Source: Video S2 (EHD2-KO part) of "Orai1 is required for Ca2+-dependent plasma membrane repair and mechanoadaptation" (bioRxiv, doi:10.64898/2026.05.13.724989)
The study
The authors work with human triple-negative breast cancer cell lines. They damage or press on the plasma membrane and test what the caveolae-associated protein EHD2, the plasma membrane calcium channel Orai1 and the caveolar protein CAV1 do in the cell's response.

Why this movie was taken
It is one of a set comparing wild-type, EHD2-KO, Orai1-KO, CAV1-KO and mouse-EHD2-reconstituted EHD2-KO MDA-MB-231 cells. By its file name, this one shows EHD2-KO cells. Cells transiently express R-GECO1.2 (red), a cytoplasmic calcium reporter that is brighter when calcium rises. An atomic force microscope cantilever with a pyramidal tip presses on one spot of the cell (maximum force 100 nN, each indentation held 20 s, 37 °C) during confocal imaging. Single panel, 16 frames, with a printed clock from -29 to 45 sec, so about 5 s apart on average; zero is presumably the start of indentation, but this is not stated. The indentation site is not marked in the two frames seen. Scale bar 5 µm.

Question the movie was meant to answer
Does cytoplasmic calcium change in a cell lacking EHD2 when its membrane is locally indented, and if so, when and where?

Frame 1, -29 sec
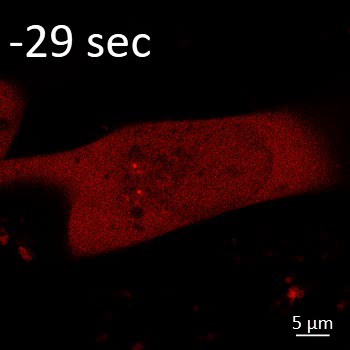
The cell appears to be at calcium rest before the indenter's presumed contact, with R-GECO1.2 giving an even, moderate signal through the body and the process leading away from it, and no local hot spot or gradient. It is an elongated MDA-MB-231 cell lacking EHD2, with part of another reporter-expressing cell nearby. The large, faintly outlined oval toward its broad end is probably the nucleus. Beside it, a perinuclear region contains small reporter-excluding compartments, probably vesicles or other organelles, and two bright puncta that are more likely accumulated reporter than calcium release, though one frame cannot settle this.

Cells generally hold cytosolic calcium near 100 nM against millimolar levels outside, using pumps at the plasma membrane and ER. Pressing the membrane could break that balance through a tear, mechanosensitive channels, or ER release followed by Orai1-mediated entry. In other work, EHD2, a membrane-bound ATPase, forms oligomers at caveolar necks and holds caveolae at the surface, where they can buffer tension. The experiment asks whether a cell without EHD2 still raises calcium when pressed, and whether any rise begins locally. Because a single-wavelength reporter also varies with expression and cell thickness, this frame serves as the cell's own baseline, not an absolute concentration.

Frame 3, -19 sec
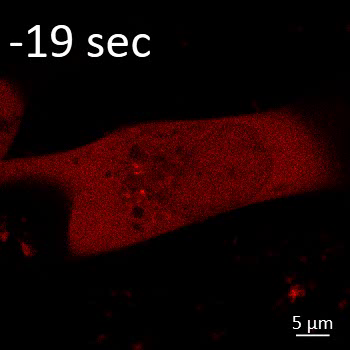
The cell is still at calcium rest: over these 10 seconds R-GECO1.2 shows no sustained rise, hot spot or spreading wave in the body or the process, and the neighbouring cell is equally quiet. The outline of the body holds, so nothing yet suggests that the indenter is deforming it. The process narrows slightly, from about 3.7 to 3.3 µm, probably through its own slow movement or a small tilt out of the optical section. Leak and pumping are presumably in balance, and the loss of EHD2 does not by itself produce visible spontaneous calcium transients in this short window.

The perinuclear puncta persist, shifting by less than a micrometre, and the upper one now resolves into two close spots. This supports the earlier reading of accumulated reporter, because local calcium puffs usually fade within about a second. In neurons the related mApple-based reporter jRGECO1a collects in lysosomes as bright, calcium-unresponsive puncta (PMC4846379), so these are probably lysosomes. The reporter-excluding compartments beside them also move only slightly, as expected of organelles jostling within the cytoplasm or drifting through the optical section.

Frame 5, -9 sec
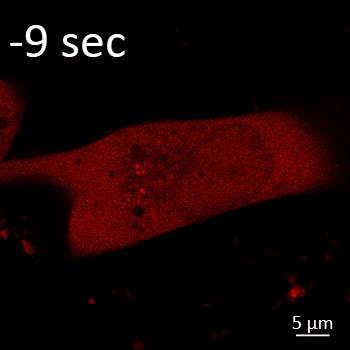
The EHD2-lacking cell stays at calcium rest. Across these 10 seconds R-GECO1.2 shows no rise beyond frame-to-frame flicker in the body, the process or the neighbouring cell, and no local source of calcium appears. The baseline now covers about 20 seconds, so a later sustained rise could be judged against a quiet cell, although brief puffs between frames would be missed.

Organelles keep moving inside this steady cytoplasm. The small reporter-excluding compartments near the base of the process shift roughly half a micrometre toward the nucleus, while the larger one deeper in the cell barely moves. This uneven movement suggests short-range transport or cytoplasmic jostling, but slight drift of the cell or focal plane could contribute. The probable lysosomes persist in the same cluster, again as expected of stored reporter. The outline shows no dent or retraction, so there is still no visible sign of mechanical loading.

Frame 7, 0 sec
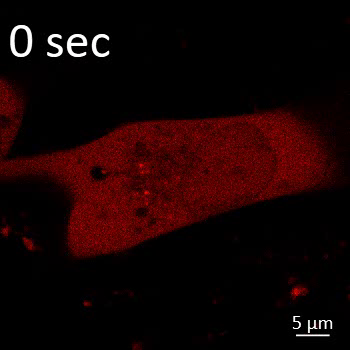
The cell is now being indented: the AFM tip has probably pushed the plasma membrane down through the optical section, displacing cytoplasm where the body narrows into the process. A sharply bounded gap in R-GECO1.2, about 2 µm wide, appears there at 0 sec but is absent at -4 sec, which supports zero as the start of indentation. A suddenly swollen vacuole is less likely given this timing. The probable lysosomes shift about 0.6 µm away from the gap, the far edge of the nucleus shifts about half as much, and the body margins on either side move out by up to about half a micrometre. This is consistent with displaced cytoplasm and with force passing through the cytoskeleton, falling off with distance.

Calcium has not visibly risen. R-GECO1.2 stays within a few percent of baseline in most of the body and does not rise in the process, with no bright rim or gradient around the gap. A small spot at its inner edge is only about as bright as the brightest specks of ordinary cytosol, so it is probably a pocket of cytoplasm or a displaced organelle rather than a local calcium signal. The faint dark track toward the nucleus may be a membrane fold or stretched organelle. Reporter loss under the tip reflects exclusion, not falling calcium, and contact may be too recent to rule out a tear or channel opening.

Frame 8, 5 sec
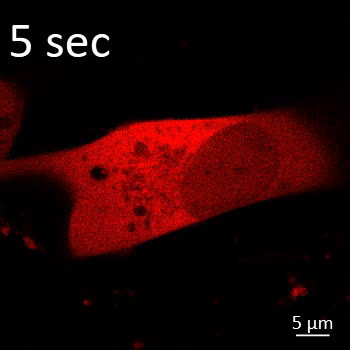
The EHD2-lacking cell has now mounted a calcium response, within about 5 seconds of contact and with the tip still pressed in. R-GECO1.2 rises strongly through the cytoplasm between the tip and nucleus, so EHD2 is not required for a rise in this cell. The unchanged neighbour argues for a response confined to the pressed cell.

The signal peaks along one flank beside the nucleus, about 10 to 12 µm from the tip, where it reaches nearly three times its resting level; at the tip's rim it is about 1.6 to 1.8 times rest, and in the lobe beside the process base about 1.4 times. This could reflect perinuclear ER release triggered by entry or by force on the cytoskeleton. In human mesenchymal stem cells, pulling on the surface can release ER calcium through the cytoskeleton even without external calcium (PMC4337650). A wave launched at the tip between frames, or Orai1 or mechanosensitive entry, also fits. Calcium has not yet filled the cell: the nucleus is up by about a fifth, the cytoplasm beyond it by about a tenth, and the distal process stays at baseline. The nuclear envelope and cytoplasmic buffering probably slow its spread. The sharp nuclear boundary confirms the earlier identification, while the probable lysosomes no longer stand out against the brighter cytosol.

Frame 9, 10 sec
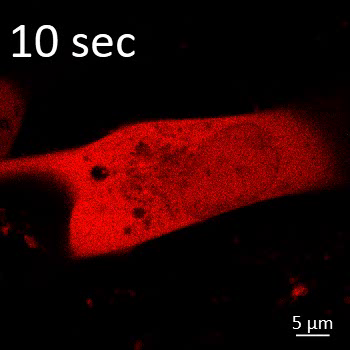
The calcium rise has become cell-wide: within another 5 seconds it has reached the process, the lobe beside its base, the nucleus and, more weakly, the cytoplasm beyond it, while the neighbour stays quiet. R-GECO1.2 in the nucleus reaches about 1.7 times rest against 2.1 to 2.2 in most of the cytoplasm on the tip side, so the nuclear edge has nearly vanished, probably because calcium passes through nuclear pores; the envelope delayed the signal without stopping it. The far cytoplasm lags at about 1.4 times rest, consistent with calcium reaching it late, past or through the nucleus.

Calcium has already fallen along the flank beside the nucleus that peaked at 5 sec, while the lobe and process base, around the tip, have risen to match it. Those parts now look brightest, but they were already brighter at rest. Relative to baseline, the flank remains as high or slightly higher, so this is a levelling of calcium through the cytoplasm rather than a clear new maximum at the tip. A wave or diffusion from perinuclear ER stores, with pumps clearing calcium behind it, would do this. Delayed entry through Orai1, mechanosensitive channels or a small tear could contribute; without a steep gradient at the gap's rim, the frames cannot separate these.

The gap persists, so the tip is probably still pressed in. The outline holds and the cytosol keeps its reporter, arguing against a large, lasting rupture.

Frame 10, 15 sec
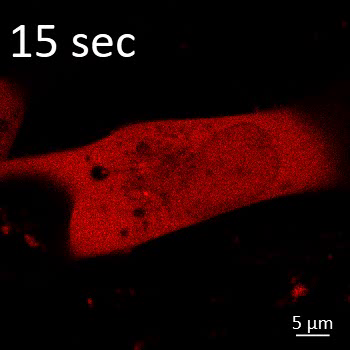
The EHD2-lacking cell is now clearing its calcium while still under load: R-GECO1.2 averaged over the cell falls from about 1.9 to 1.5 times rest within 5 seconds, yet the gap under the tip keeps its size and place. The neighbour stays steady, so bleaching is an unlikely cause. Calcium drops most in the cytoplasm between the process and the nucleus, where it was highest, and less in the nucleus. The cytoplasm beyond the nucleus does not fall at all; it holds at about 1.4 times rest, its highest so far, so calcium is still arriving there as fast as it is removed. This flattens the earlier gradient.

Over the cell as a whole, removal now outpaces supply, probably through ER and plasma membrane pumps with some mitochondrial uptake. This makes a large, persistently open tear less likely, since unrestrained influx should hold calcium high around the tip. It fits a finite release from stores or brief entry through channels that then close, although a small leak or continuing Orai1 entry could be masked by the pumps.

A bright perinuclear punctum stands out again, probably a lysosome re-emerging as the cytosol dims rather than a new calcium source.

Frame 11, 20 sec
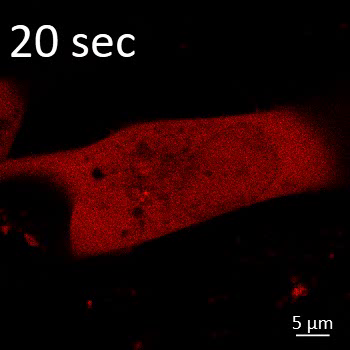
The EHD2-lacking cell keeps clearing calcium as the load probably starts to come off. R-GECO1.2 falls again throughout the body, process and nucleus, and now also beyond the nucleus, while the neighbour changes little. The body and nucleus have converged on roughly 1.25 to 1.3 times rest, as expected when pumps in the ER and plasma membrane act across the whole cell after the source has largely shut down. The reporter's own calcium unbinding may also shape this tail.

The gap under the tip narrows from about 2.1 to 1.6 µm, losing roughly two fifths of its area, and the small pocket of cytoplasm at its inner edge is no longer distinct. This matches the planned 20 s hold: a withdrawing pyramid would cut the optical section with a narrower cross-section, letting cytoplasm flow back. Slow viscoelastic relaxation under the tip could also narrow it. No new calcium rise appears around the shrinking gap, so any early unloading has not visibly opened a tear or channels.

The lower cluster of probable lysosomes is distinct again, as two spots against the dimmer cytosol, supporting stored reporter; the upper cluster is only faint, probably through movement or focus.

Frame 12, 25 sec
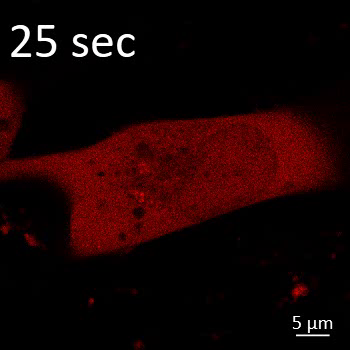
The EHD2-lacking cell is refilling the indented spot as the load comes off: the gap shrinks from nearly 2 µm across to an irregular remnant under 1 µm, and cytoplasm holding R-GECO1.2 occupies the space around it. This strengthens the reading of tip withdrawal at the end of the 20 s hold over slow relaxation under a fixed tip. The remnant could be the last of the tip, a membrane dimple that has not yet recoiled, or a small vesicle returning to the spot.

Unloading triggers no second calcium response. The excess R-GECO1.2 signal over rest more than halves again, from about 26% to 11%, without a bright rim at the closing site, so the membrane there is probably sealed or was never torn widely; a tiny leak could still be hidden by pumping. The excess has roughly halved every 5 seconds since 15 sec, as expected of clearance in proportion to what remains, and releasing the load does not visibly interrupt it. The far nuclear edge and perinuclear compartments stand out more clearly, probably through lower cytosolic signal and a small focal shift as the cell relaxes.

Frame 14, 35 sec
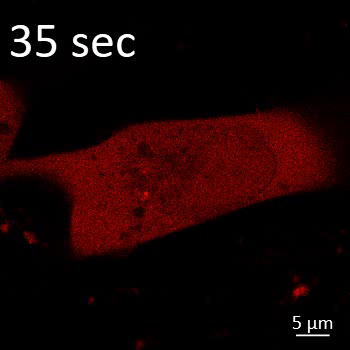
The EHD2-lacking cell is settling back towards calcium rest, with the indentation now almost erased. R-GECO1.2 drifts down only slightly in the body and nucleus over these 10 seconds, to about 1.05 times baseline, as expected when pumping and leak approach balance again; a small focal change or bleaching could account for part of so small a drop. No calcium hot spot appears where the tip had been, so unloading has still not triggered a visible second wave.

The process behaves differently: it drops below its own baseline and narrows from about 2.8 to 2.6 µm, while the body's margin at its base draws in by about 0.3 µm. The fall there therefore probably reflects a process that is thinning or leaving the optical section rather than calcium below rest. It had already narrowed slowly before contact, so indentation need not be the cause.

The remnant of the gap fades to a faint speck that can hardly be told from the neighbouring organelles. This favours a residual dimple or tip trace over a stable vesicle, although a vesicle leaving the focal plane would look similar. Cytoplasm retaining its reporter fills the site, consistent with an intact or resealed membrane, but calcium imaging alone cannot show whether a brief tear was repaired. The lower probable lysosome cluster now appears as one compact spot, probably through organelle movement or focus.

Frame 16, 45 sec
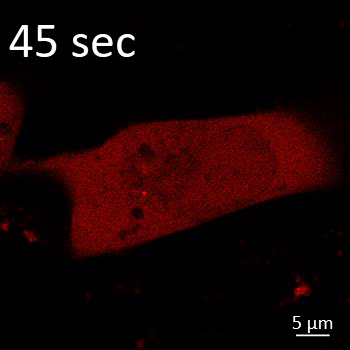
The EHD2-lacking cell remains near calcium rest: over these 10 seconds R-GECO1.2 stays almost steady in the body, within a few percent of baseline, with no second wave and no hot spot at the former indentation. Pumping and leak are probably close to balance again. The nucleus now stands out slightly darker than the cytoplasm beyond it, much as it did before contact, which fits the loss of the calcium that had spread into it.

The process next to the neighbouring cell keeps thinning and dimming, already by 40 sec and further by 45 sec: its width falls from about 2.6 to 2.2 µm and its signal to roughly half its level at 35 sec, while the body margin at its base draws in further. The change continues a trend that began before contact, and body and neighbour hold their brightness, so a single focal jump is unlikely. Slow retraction or thinning of the process is the simpler reading, although the process lifting or tilting out of the optical section would look similar. Because it started before indentation, it cannot be credited to the calcium transient alone.

In this one cell, then, indentation evoked a single, cell-wide transient that began to clear under full load, losing about 40% of its excess before the gap started to shrink. EHD2 is therefore dispensable for a response. Whether its loss alters size, timing or calcium source requires matched wild-type and reconstituted cells.

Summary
A resting cell keeps cytosolic calcium low by balancing leak against pumps in the plasma membrane and ER, and mechanical force can break that balance through channels, tears or store release. This cell, EHD2-KO by its file name, held a steady R-GECO1.2 baseline in its body from -29 to -4 sec. At 0 sec a sharp gap about 2 µm wide appeared where the body narrows into the process, probably the tip displacing cytoplasm, with no clear calcium rise yet. By 5 sec calcium had risen strongly between the tip and the nucleus, to nearly three times rest along a perinuclear flank and about 1.6 to 1.8 times at the tip's rim. By 10 sec it was cell-wide at about 1.9 times rest: near 2.1 to 2.2 through the tip-side cytoplasm, 1.7 in the nucleus and 1.4 beyond it. Calcium fell from 15 sec although the gap kept its size, first on the tip side and only after 15 sec beyond the nucleus, so removal, probably by pumps, outpaced supply under load. The gap narrowed at 20 sec, matching the planned hold, and was almost gone by 35 sec. The calcium excess roughly halved every 5 sec from 15 to 25 sec and stayed near rest to 45 sec, with no second wave. The process thinned slowly from before contact to the end.

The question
Yes: cytoplasmic calcium rises in this cell during indentation. The rise is not evident at 0 sec, regional at 5 sec and cell-wide at 10 sec. It declines from 15 sec and is within about 10% of baseline from 25 to 45 sec. The quiet neighbour and flat baseline link the rise to the indentation. The movie answers whether and roughly when clearly, but where only partly: 5 sec sampling in one optical section could miss an origin at the tip. It cannot identify the calcium source or show whether the membrane tore.

The set's other single-cell movies all show a transient too, including the Orai1-KO cell, so a rise on indentation does not by itself implicate Orai1. Their displayed rises are larger: at least about 11-fold in wild type, about 9 in the reconstituted cell, 10 in Orai1-KO and 6 in CAV1-KO. A weaker response without EHD2 would fit the reduced surface Orai1 reported in EHD2-KO TNBC cells (PMC9988264). But those cells start much dimmer, display settings and frame intervals differ, and each is one cell, so the movies do not settle what EHD2 contributes. Repeated, matched recordings would.

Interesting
First, the earliest visible peak lies beside the nucleus, about 10 to 12 µm from the tip. Force or a small initial entry may trigger ER release there; in mesenchymal stem cells, force at the surface can release ER calcium (PMC4337650). I am moderately sure of the location but unsure of the cause. Faster imaging with an ER calcium reporter, calcium-free medium or thapsigargin pretreatment would test it.

Second, calcium begins to clear while the gap keeps its full size: about 40% of the excess is gone by 15 sec. Channels may inactivate, stores may empty, or a small tear may seal. I am fairly confident of the decline, but not of the mechanism. Longer holds, a membrane-impermeant dye and pump or channel inhibitors would help separate these.

Third, the process beside the neighbour thins from about 3.7 µm at the start to 2.2 µm at the end and dims most after 30 sec. Because the thinning began before contact, indentation is unlikely to have started it, though it could have hastened it. I am fairly confident of the trend, but not whether the process retracts or lifts out of the section. Longer z-stacks with a calcium-insensitive volume marker would decide, and myosin II inhibition would test contraction.

